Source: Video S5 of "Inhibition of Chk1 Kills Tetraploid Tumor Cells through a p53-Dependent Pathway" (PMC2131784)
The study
The authors use diploid human colon cancer cell lines (HCT116, RKO) and tetraploid clones derived from them, which carry exactly twice the chromosome content. They reduce or block the checkpoint kinase Chk1 by siRNA, dominant-negative mutants or drugs, and compare cell division and cell fate in diploid and tetraploid cells.

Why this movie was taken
It is one of a set of live recordings of dividing tetraploid RKO cells after Chk1 depletion. The cells stably express histone H2B-GFP (green), which marks chromosomes and chromatin; nothing else is labelled, so cell outlines are not shown. They were transfected with a Chk1-specific siRNA (Chk1a) and monitored 48 h later, at 37°C and 5% CO2, with a laser-scanning confocal microscope. Single panel, 90 frames, 224 by 248 pixels. No clock or scale bar is visible in the first and last frames, and the frame interval and scale are not stated. Several nuclei are in the field; the cell of interest is not marked.

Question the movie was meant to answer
How does a tetraploid cell lacking Chk1 go through mitosis, how long does it take, and what is the outcome?

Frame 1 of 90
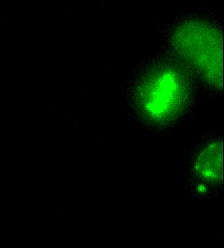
The cell at the centre is in mitosis, with its tetraploid chromosome set condensed and mostly gathered into a plate, as at prometaphase or metaphase. H2B-GFP shows a compact, saturated bar of chromatin inside a dim haze, probably unincorporated histone and out-of-focus light filling the rounded cell after nuclear envelope breakdown. The plate is uneven, with a spur at one end, and one or two faint specks lie off it toward one side, possibly chromosomes that have not congressed.

Normally, spindle microtubules capture sister kinetochores and pull them to the equator, while unattached kinetochores keep the spindle assembly checkpoint on and hold back APC/C-Cdc20. Once all are attached, cohesin is cleaved and the sisters separate. Tetraploid cells must align twice as many chromosomes, and often carry extra centrosomes that can build multipolar spindles. Chk1, best known for restraining Cdk1 after DNA damage, also supports Aurora B and BubR1 at kinetochores in other work [PMC7574881]. The experiment asks whether tetraploid cells can divide faithfully and survive without it.

One neighbour is in interphase, with a large, smooth nucleus. The other is harder to place: its chromatin is gathered in dense patches against the rim of a dim nucleus, with a separate compact body beside it. That pattern fits early apoptosis better than healthy interphase, although the small body could instead be a micronucleus from an earlier faulty division. Spindle poles are unlabelled, so their number is still unknown.

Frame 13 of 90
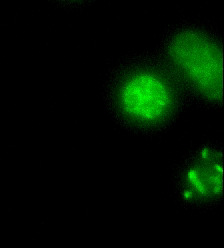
The dividing cell has not visibly separated its chromosomes. Its plate tilted and then opened into a ring with a dim centre, as expected if the whole spindle rolled until the plate faced us. The ring is about as wide as the plate was long, which fits rotation better than scattering. A ring also fits chromosomes arranged around a central spindle.

The centre has since filled in and the chromatin has become a mottled, smoother disc. This could be chromosomes shifting within the plate or a change of focus, but loss of alignment, or early decondensation on slipping out of mitosis, is also possible. Two sister sets stacked along the viewing axis would look like one disc, so anaphase cannot be excluded.

The lower neighbour is probably dying: its rim chromatin has gathered into a few coarse bars and clumps, too few for a tetraploid chromosome set, around a dim interior. The larger neighbour stays smooth and in interphase.

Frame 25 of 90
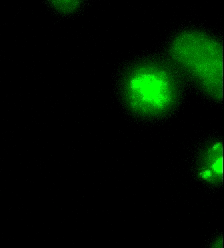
The tetraploid cell is still in mitosis, and its chromosome plate keeps turning while part of the set fails to stay on it. The disc became clumpier and then swung into a thick band about as long as the starting plate, with faint chromosome clusters off both faces. It turned partly face-on again as a lobed disc, and then came back as a band with a dimmer fringe on one side; it is now a dense mass with short arms. This return to compact chromatin makes the decondensation I raised earlier unlikely, and no two sister sets have moved apart, so anaphase now seems unlikely too.

Because the band and the disc share nearly the same long dimension, a rolling spindle with one main plate explains most of these changes. The off-plate clusters are the part that rolling does not explain, and they suggest chromosomes with poorly corrected kinetochore attachments. A multipolar spindle remains possible, but no lasting three-armed plate has appeared, as it does in the study's recording of a tripolar division. The continued delay suggests that some checkpoint signalling persists despite the Chk1 siRNA.

In the lower neighbour, the coarse bars shortened and merged into a larger, dense mass as it moved partly out of view, which fits pyknosis in a dying cell, though a failed multipolar mitosis could also leave such clumps.

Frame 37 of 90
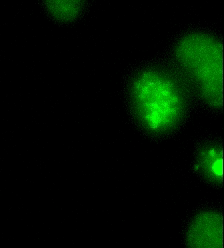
The tetraploid cell held its chromosomes around one clear axis for most of this interval, and then the plate broke up. For about nine frames most of the chromatin stayed in a thick plate seen edge-on, while smaller clusters lay off it on both sides and persisted, as expected for chromosomes stranded near two opposite poles. That supports a mainly bipolar spindle with failed congression, though extra poles out of view remain possible. Such chromosomes, if poorly attached, would keep the checkpoint active and explain the delay.

Between the last two frames the plate loosened abruptly. The chromatin is now a mottled mass stretched along the former pole-to-pole axis. It covers about the same area as the earlier face-on disc but is longer and narrower, so rotation alone is a poor explanation. The onset of anaphase fits best: in companion recordings of Chk1-depleted tetraploid cells, a plate loosens in much the same way one or two frames before the sister sets part. Sisters separating unevenly after a long arrest (cohesion fatigue, known from other cells [PMC3149067]) is the alternative, since no distinct daughter sets are visible yet. The stranded clusters had not visibly joined the plate before it broke up.

The lower neighbour's chromatin is now one rounded, dense body with small fragments, strengthening the case for apoptosis.

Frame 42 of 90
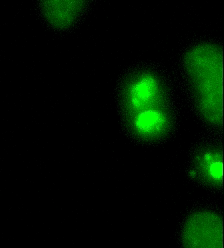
The tetraploid cell has entered anaphase. Within one frame of the mottled mass its chromosomes had parted toward two ends of the cell: one dense mass at one end and a pair of smaller ones side by side at the other, one of them ring-like. The paired masses together hold roughly as much H2B-GFP as the single one, although saturation hides some of the latter. The chromatin therefore divided into two similar halves, with one half split. Two poles lying close together at that end would do this; so would a bilobed set at a single pole. It differs from the three well-separated groups in the study's recording of a tripolar division. The stranded clusters seen before anaphase can no longer be told apart, so some probably went to a pole without proper attachment. Separation was fast after the long delay, as expected once APC/C activates separase.

The paired masses then came together into one irregular mass, and the two remaining groups drew closer by about a quarter instead of moving apart. The dim H2B-GFP haze, clearly waisted at first, now surrounds both as one rounded body. That suggests the cleavage furrow is weak or relaxing, which would leave one binucleate cell, though tilting of the cell could also shorten the gap. The dying neighbour is unchanged.

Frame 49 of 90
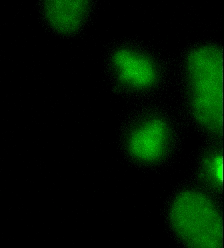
The tetraploid cell has left mitosis and is building two daughter nuclei. As Cdk1 activity falls and phosphatases such as PP1 and PP2A take over, chromosomes normally decondense while nuclear envelopes re-form. Accordingly, both H2B-GFP masses gradually lost their saturated cores, swelled and became smooth, approaching the texture of the interphase neighbours; the upper one dimmed first.

The nuclei also moved apart, with the largest step at the very end. A haze still bridged them until the last frame, when the gap cleared for the first time. This makes a failing furrow and a binucleate cell less likely than in my last note, but one frame is too little to show that cytokinesis is complete: the daughters may be stretching apart on a thin bridge, or free histone may have been re-imported, and no membrane is labelled.

Two main nuclei formed, so any third spindle pole did not yield a separate daughter of similar size. The upper nucleus is bent and notched, perhaps because its two chromosome groups were enclosed together, and a very faint speck beside it may be a small micronucleus. Similar nuclear sizes do not show equal segregation. The dying neighbour remains condensed.

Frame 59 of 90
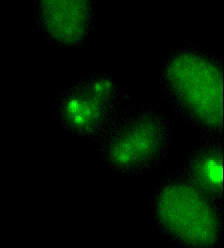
The daughters failed to stay apart at first, and both now appear to be starting apoptosis soon after mitotic exit, one ahead of the other. The two nuclei drew back toward each other and the H2B-GFP haze again bridged the gap for several frames, so their wide separation in my last note was only temporary; the gap then cleared and stayed clear. Cytokinesis, if it succeeded, was therefore probably completed late, after a lingering bridge, although blur from two close nuclei may add to the haze.

The upper daughter's notched nucleus became lobed, a small speck showed briefly beside it, and then a larger, smooth body separated from it. Within one or two frames chromatin in both parts began to collapse into bright foci in a dimmer background, and the foci have since become more distinct. The lower daughter followed a few frames later: its H2B-GFP first gathered at one side, and now its nucleus is elongated, dimmer and weakly clumped, so its death is less certain.

The small body appeared just before the condensation. It may hold missegregated chromosomes, perhaps from one of the paired anaphase groups, but with so short a lead, early apoptotic budding is about as likely.

Lost or damaged chromosomes could engage p53, which is wild type in RKO cells [PMC8071198], then Bax, mitochondrial permeabilization and caspases, but none is labelled. The interphase neighbours stay smooth, arguing against general phototoxicity.

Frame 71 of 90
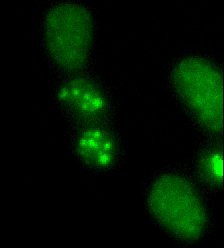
Both daughters are now in apoptosis, which settles the doubt I left about the lower one. Its nucleus rounded up and its H2B-GFP chromatin broke from a weakly clumped state into several discrete balls, which then kept much the same arrangement. In the upper daughter the balls are less settled: they crowded into a few large masses, then one dominant sphere with smaller fragments, then spread out again. Blebbing and contraction of the dying cell could shuffle them, as could its rolling.

In other apoptotic cells, caspases release the nuclease CAD and cleave lamins, so chromatin collapses and the nucleus fragments; cleaved ROCK1 drives blebbing. The small body's foci are no longer distinguishable from the rest, so its origin as a micronucleus is less certain than I suggested.

The sisters' close timing suggests a shared death signal inherited from their mother, perhaps from the long mitosis, although each could also carry lethal chromosome imbalances. The interphase neighbours remain smooth.

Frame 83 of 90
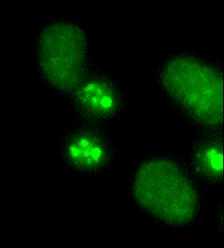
Apoptosis is advancing in both daughters: their chromatin is gathering into fewer, denser balls. In the lower daughter, about six foci gave way to about four large H2B-GFP masses, which later crowded together. In the upper daughter, a dominant sphere reappeared early and persisted beside weaker fragments while the elongated nucleus became compact. Focus may contribute to the brightness, but not easily to the sustained change in both. In other apoptotic cells, nuclease cleavage and loss of lamin support let condensed chromatin collapse this way. Part of the late crowding could instead be the balls being reshuffled as the cell contracts or rolls.

A soft haze now surrounds the balls without a clear nuclear edge, so some histone may have leaked into the cytoplasm, although out-of-focus glow is an alternative. The retained signal argues against complete lysis so far.

Apart from a momentary approach at the start, the daughters kept a nearly constant distance, a little closer than before, with only weak haze between them. They behave as two separate dying cells that are no longer spreading or migrating apart. The earlier-dying neighbour, a dense body with fragments in a similar haze, still has not been cleared. The interphase nuclei remain smooth and shift position, so death is still selective.

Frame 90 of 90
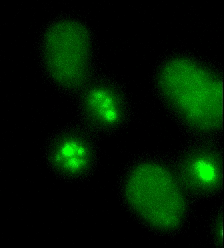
Both daughters remain in late apoptosis, with fragmented chromatin but no sign of lysis or clearance. In the lower daughter, the H2B-GFP balls crowded into one mass and then loosened again, with a few faint specks at its edge, perhaps small apoptotic fragments. The balls are therefore at least partly being reshuffled, by cell contraction or rolling, rather than only fusing. The upper daughter kept its dominant sphere; its final dimming is probably focus, since the interphase nuclei blur too. The earlier-dying neighbour, now fully in view, is still one dense body.

Overall, this tetraploid cell spent at least 36 frames in mitosis before anaphase, kept some chromosomes off its plate, separated them abnormally, and produced two daughters whose chromatin began to collapse roughly 20 frames after anaphase started. That fits Chk1 loss making tetraploid mitosis error-prone and lethal, with p53–Bax signalling a plausible but unlabelled route. It is not the only outcome: in companion recordings other Chk1-depleted tetraploid cells divide normally and their daughters stay smooth, and untreated tetraploid cells also divide abnormally at times. The surviving interphase nuclei suggest that death follows division, but their knockdown is unknown, and this movie has no control of its own.

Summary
In dividing cells, the spindle checkpoint holds back APC/C until kinetochores are attached; separase then parts the sister chromatids and nuclei re-form. Here a tetraploid RKO cell, already in mitosis at frame 1, struggled with that sequence. Its H2B-GFP-marked plate rolled from edge-on to a ring and disc by frame 13, then alternated between band and lobed disc to frame 25, with some chromosomes off the plate. From frames 28 to 36 a bipolar-looking plate persisted with chromosomes stranded on both sides. It loosened at frame 37, and by frame 38 the chromosomes had parted into one dense mass at one end and a pair of smaller ones at the other; the pair merged by frames 40–41. Two smooth daughter nuclei re-formed by about frame 49 and briefly moved far apart, but haze bridged them again from frames 50 to 55 before the gap cleared, so cytokinesis was probably late. From frames 55–57 the upper daughter's chromatin collapsed into foci, and the lower one followed within a few frames. Both looked clearly apoptotic by frames 62–64 and stayed fragmented to frame 90. A neighbour that was probably dying from the start became one dense body, while the interphase nuclei stayed smooth. The frame interval is unknown, so no duration can be given in minutes.

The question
The movie answers partly. This cell goes through a prolonged, disorderly mitosis with failed congression (frames 1–36) and an abnormal anaphase (37–42) in which one half of the chromatin is split. It exits as two daughters, and both die with apoptotic chromatin (55–90). The outcome is clear for this one cell. Duration is not: mitosis began before frame 1, lasted at least 36 frames before anaphase, and the interval is unstated. In the study's recording of normal mitosis in Chk1-depleted tetraploid cells, chromosome condensation to anaphase takes about 11–14 frames, so this cell is roughly three times slower if the intervals match. Spindle poles, membranes, chromosome number and caspases are unlabelled, so extra poles, missegregation and the death pathway remain inferences. Other Chk1-depleted tetraploid cells in companion recordings divide normally or into three, with daughters that stay smooth while filmed, and untreated tetraploid cells also divide abnormally at times. Without counts or a knockdown readout, this cell alone cannot show that Chk1 loss caused these events.

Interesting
1. One anaphase half was split in two, yet two main nuclei formed (frames 38–49), and a small body later separated from the notched one (frame 54). The split pair together held about as much chromatin as the other half, so two nearby poles, or one pole with a bilobed set, fit better than three equal poles. Moderately sure of the groups, unsure of the poles. Test: image centrin and tubulin in three dimensions, and count chromosomes in the daughters by FISH.

2. The sisters died almost together, while their nuclei were still about half the area of their interphase neighbours (frames 49–62). They may have inherited a death signal from the long mitosis rather than dying from their separate chromosome imbalances; a lingering cytoplasmic bridge to about frame 55 could also have let them share one. In other cells, prolonged mitosis triggers p53 through 53BP1 and USP28 [PMC4946878]. Sure of the timing, unsure of the cause. Test: follow many sister pairs with p53 and caspase reporters and a membrane marker, delaying mitosis without missegregation in some.

3. Dying cells showed different chromatin patterns: the neighbour went from rim to clumps to one dense body, whereas the daughters formed many balls. This could reflect cell-cycle stage, death pathway or simply stage of apoptosis. Low confidence, since the neighbour's history is unseen. Test: longer recordings with caspase inhibition or CAD loss, and a cell-cycle reporter.

